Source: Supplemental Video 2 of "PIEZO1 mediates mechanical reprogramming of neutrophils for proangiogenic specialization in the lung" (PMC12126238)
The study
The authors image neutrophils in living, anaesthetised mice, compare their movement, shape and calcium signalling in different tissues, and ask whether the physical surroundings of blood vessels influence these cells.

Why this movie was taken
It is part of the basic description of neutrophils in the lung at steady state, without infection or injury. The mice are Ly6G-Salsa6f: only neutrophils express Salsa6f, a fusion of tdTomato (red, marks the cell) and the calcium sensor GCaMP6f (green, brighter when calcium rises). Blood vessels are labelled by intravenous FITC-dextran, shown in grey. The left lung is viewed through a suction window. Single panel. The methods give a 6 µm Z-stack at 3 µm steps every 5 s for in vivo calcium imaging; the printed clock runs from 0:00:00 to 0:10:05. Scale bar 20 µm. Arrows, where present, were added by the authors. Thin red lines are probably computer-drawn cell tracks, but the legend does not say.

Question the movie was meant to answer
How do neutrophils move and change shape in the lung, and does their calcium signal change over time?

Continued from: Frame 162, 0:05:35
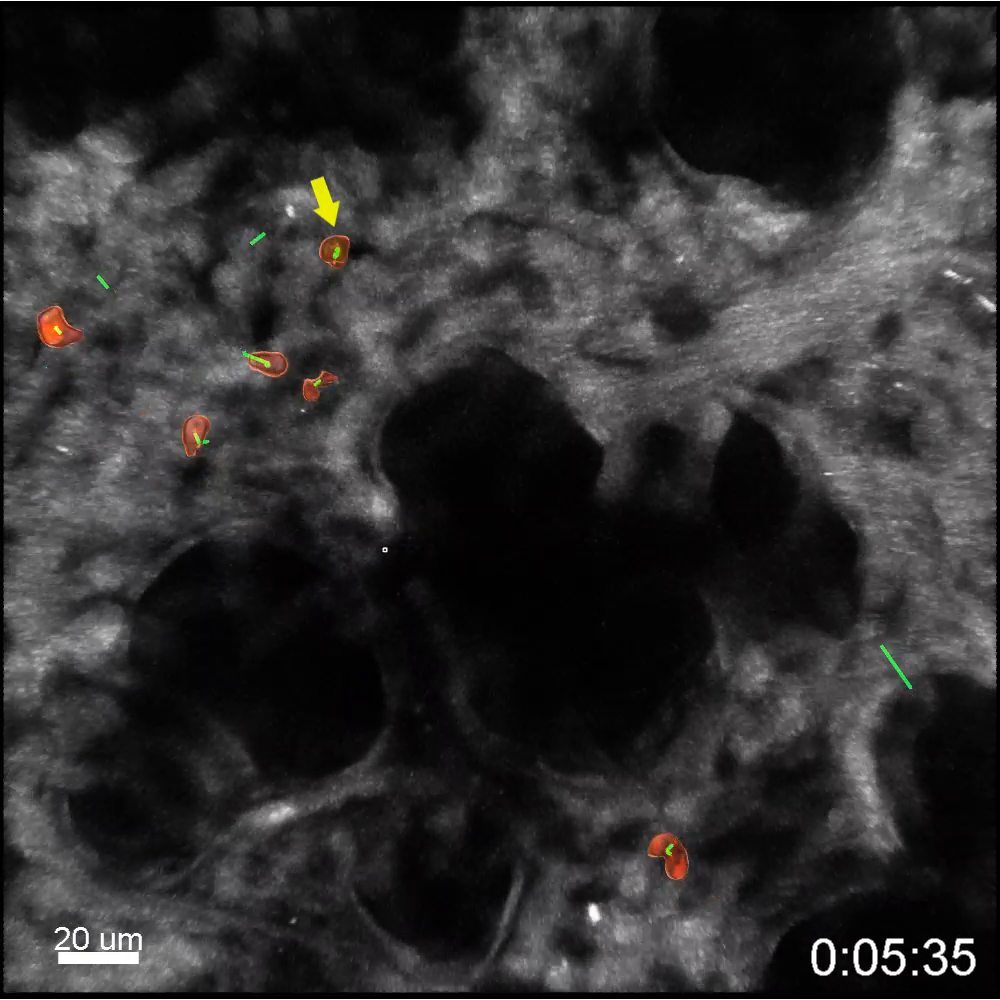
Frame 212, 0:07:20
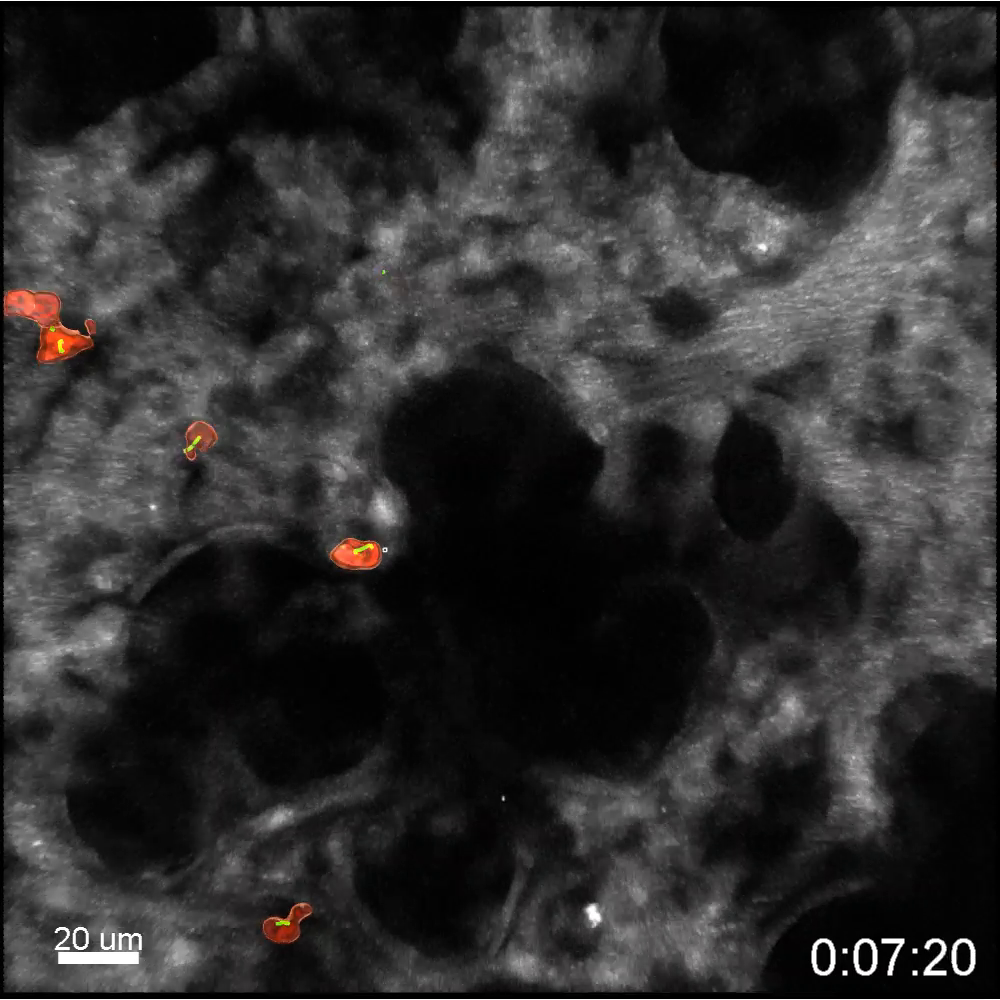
The capillary bed turns over part of its resting neutrophil pool while some cells stay held. The arrowed neutrophil and two neighbours disappear within about 10 s of one another and are all gone by 6:00, so lodging, with or without a calcium pulse, ends in minutes. The plasma pattern shows no matching jump, which favours release, perhaps by a change in local flow, over a tissue-wide depth shift. The tapered resident below them stays put with low GCaMP6f, but bends and then rounds up behind a small tail.

At the junction between two alveoli, a lobed neutrophil appears by 6:45. Over the next 35 s, it becomes a compact oval and shifts about 5 µm. That is slow enough for crawling, though gradual sliding under flow would look similar. It shows no distinct GCaMP6f pulse, again separating reshaping from calcium.

Near the pleural field's edge, a second neutrophil joins the resident at 6:00; a thin, knob-tipped extension is out by 6:35, and a third cell abuts them at 7:20. They may share a narrow segment; clustering signals are possible but unproven. In the lower bed, a neutrophil vanishes at 6:40 and returns by 6:45, probably through depth movement, before becoming dumbbell-shaped.

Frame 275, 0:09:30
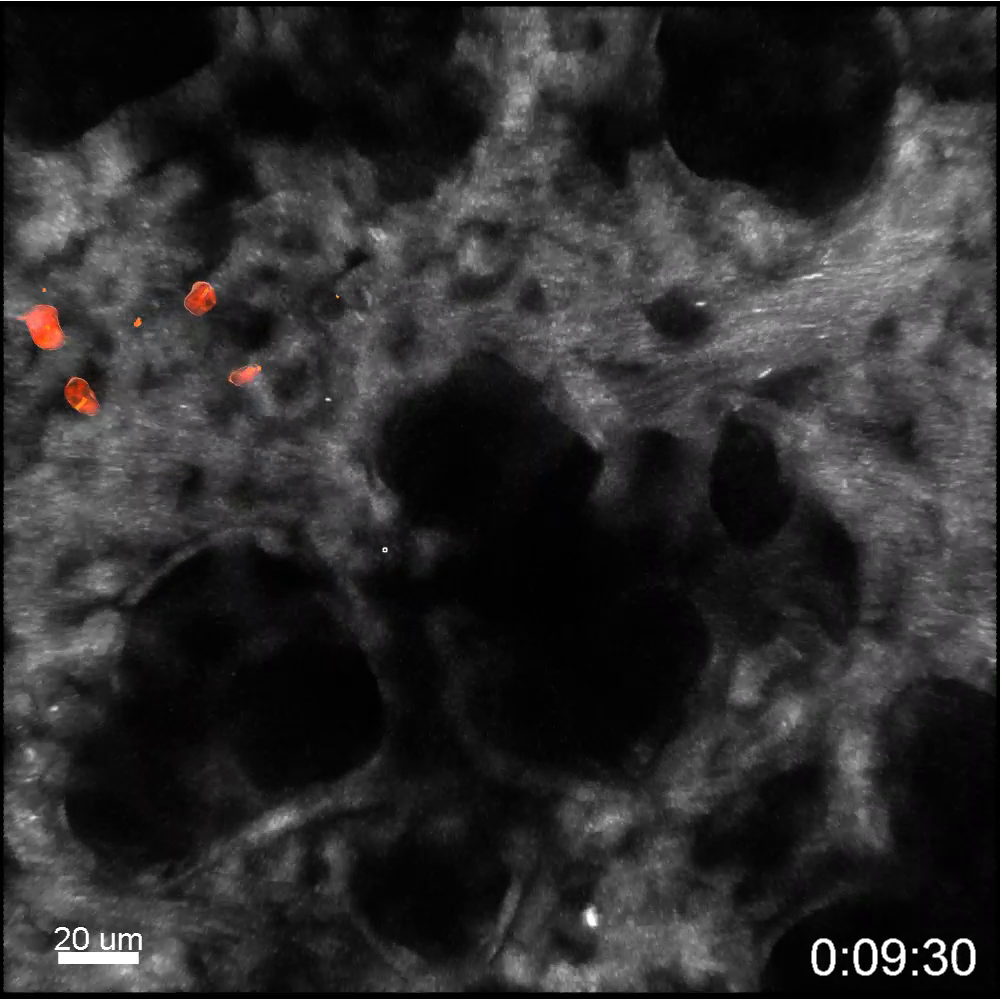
Calcium rises in a freshly lodged neutrophil that barely changes shape, and then in touching neutrophils whose chain soon clears. The first cell lodges at 7:40, rounded and about 10 µm long. At 8:05–8:10 GCaMP6f brightens over nearly half of it, fading by 8:15, while its length stays within about 1 µm; adhesion or another receptor signal could act without visible squeezing.

At the pleural field's edge, the chain packs together at 8:35. In this arrowed chain, GCaMP6f is high in the end cell at 8:45, while at 8:50 a neighbour is brightest; both fade by 8:55–9:00. The second could be responding to a signal from the first, but shared squeezing or a change in flow would explain the timing too. The chain is gone by 9:05, as if a shared blockage opened, though loss from the imaged depth is possible. A compact, calcium-low neutrophil occupies the site from 9:15, either a new arrival or a returning one.

Nearby, a neutrophil trails a thin, beaded tail that is gone by 9:05, and its body then narrows without a clear calcium pulse. The tail was probably retracted, although shedding cannot be excluded. The cell lodged since 2:25 is gone by 8:00, and those at the alveolar junction and in the lower bed have also left, so retention again proves temporary.

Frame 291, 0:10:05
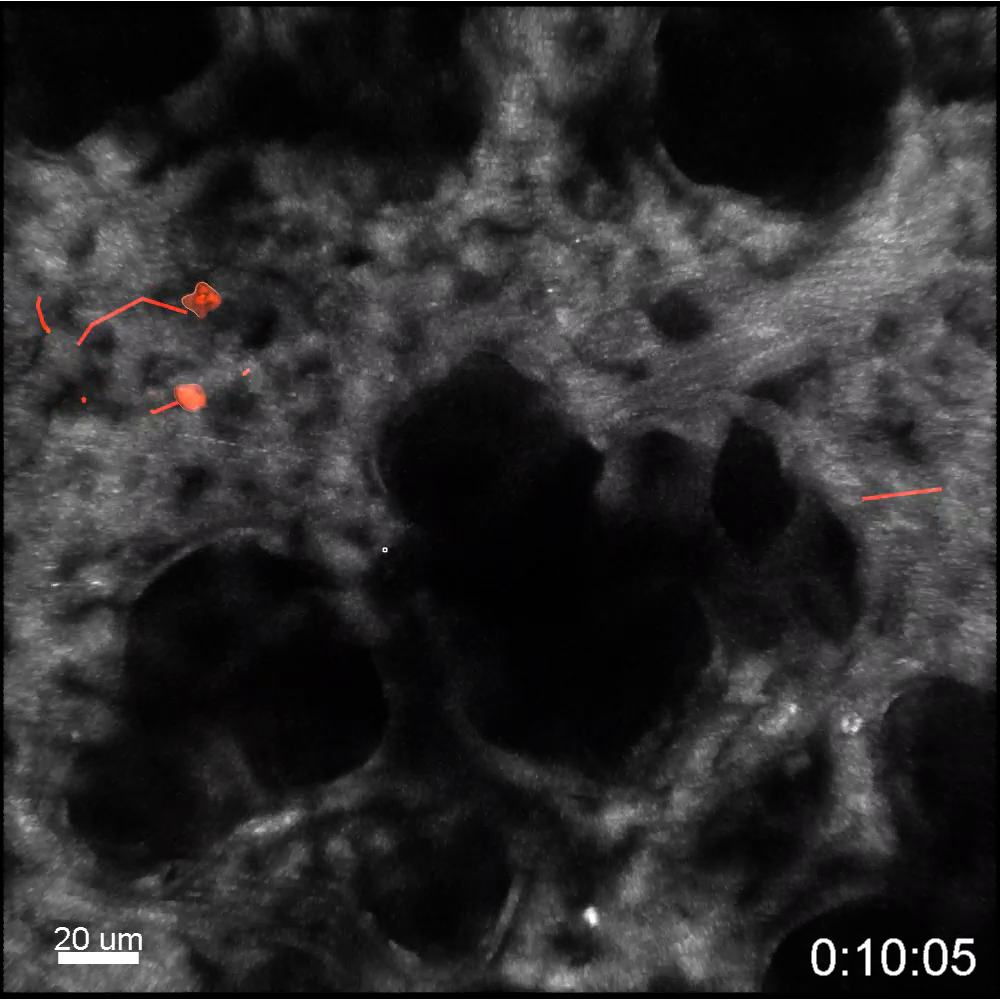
The capillary bed takes in another burst of neutrophils and releases most of them, so this part of the resting pool turns over within 30 s. By 9:40, about three new cells crowd against the neutrophil at the pleural field's edge, near where the earlier chain formed, as if this segment were a recurrent bottleneck. One then travels about 14 µm and 12 µm in successive 5 s intervals, stopping beside a lodged neutrophil at 9:55. That is probably flow-driven movement, and the line through its positions supports reading such lines as tracks.

The edge neutrophil pushes out an extension by 9:50–9:55 and is gone by 10:05, as are the neighbour below it and the traveller. The lodged cell remains but becomes lobed. Another cell, broad and faint from 9:50, shifts about 10 µm after 9:55 and becomes compact, though depth may affect its appearance.

No clear cell-wide GCaMP6f pulse accompanies this traffic. Calcium pulses are thus an occasional accompaniment to lodging and deformation, not a requirement for transit or reshaping; their trigger remains unproven.

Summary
Neutrophils in the uninfected lung form a resting pool that stays in the capillaries by repeatedly stopping and restarting. Cells arrive singly or in bursts, at speeds that suggest blood flow, lodge for seconds to minutes, reshape and leave. Three cells present at 0:00 were still near their sites at 2:45, but two had left by 3:20. The third hopped about 25 µm around 4:05 and lodged again. Another, lodged at 2:25, stayed for more than five minutes. At the pleural field's edge, the kymograph shows only a brief visit before about 4:30, lasting occupancy from about 4:50, added neighbours near 6:00 and 7:20, and a short vacancy just after 9:05. Cells then refilled the site and left by 10:05.

Calcium was mostly low, with brief rises at 0:30, 0:50 (the strongest), 2:45–2:50, 4:25–4:35, 5:30, 8:05–8:10 and 8:45–8:50. Most lasted about 5–15 s. Several followed lodging or deformation, but the 0:50 pulse came as a lodged cell shortened, the 8:05 pulse came with little shape change, and many cells reshaped without one. Narrow capillaries probably cause much of the stopping; adhesion may contribute. A 6 µm stack means that some disappearances may be movements in depth.

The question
The movie answers the descriptive question clearly in part: neutrophils alternate long pauses with fast hops, change between rounded, tapered, dumbbell and lobed forms, and show short calcium pulses on a low baseline. Frames at 2:20–2:50 show arrival, lodging, narrowing and a pulse; 4:00–4:35 show release, re-lodging and a later pulse; 0:25–1:10 show two pulses in one retained cell. The reshaping at 6:45–7:20 and traffic at 9:40–10:05 occur without clear pulses. The movie does not show what triggers calcium or whether calcium changes movement. In inflamed mouse lungs, a preprint reports neutrophil calcium rises coupled to deformation in capillaries about 5.6 µm wide and reduced by the mechanosensitive-channel blocker GsMTx4 (PMC13419584). Capillary width was not measured here, 5 s sampling can miss rapid events, and FITC may contaminate weak GCaMP6f signals.

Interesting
1. One capillary site repeatedly gathers neutrophils (6:00–9:00, then 9:15–10:00), with neighbours raising calcium at 8:45 and 8:50. A narrow or sticky segment could trap cells, and one might signal another. The clustering is clear, but its cause and any signalling are uncertain. The tissue drifts sideways only slowly, about 3–4 µm over the movie, so bulk lateral drift does not explain the abrupt arrivals, although depth changes may affect which cells are seen. Faster, deeper imaging with flow measurement, then blockade of adhesion or leukotriene B4, would test this.

2. The wedged cell's calcium rises slightly at its narrowed forward end (2:45), then throughout the cell (2:50), suggesting local stretch or adhesion signalling that spreads. Confidence is low to moderate, from one cell and two time points. Piezo1 or integrin inhibition, tested alongside dye-free imaging and microchannels of known width, could separate these causes.

3. Neutrophils form thin, knob-tipped or beaded processes, one toward a later path at 4:00 and another gone by 9:05. They could be protrusions entering side branches, tethers drawn out by flow, or material about to be shed. The processes are clear; their function is not. Membrane labelling, faster volumes and actin inhibition could distinguish these.

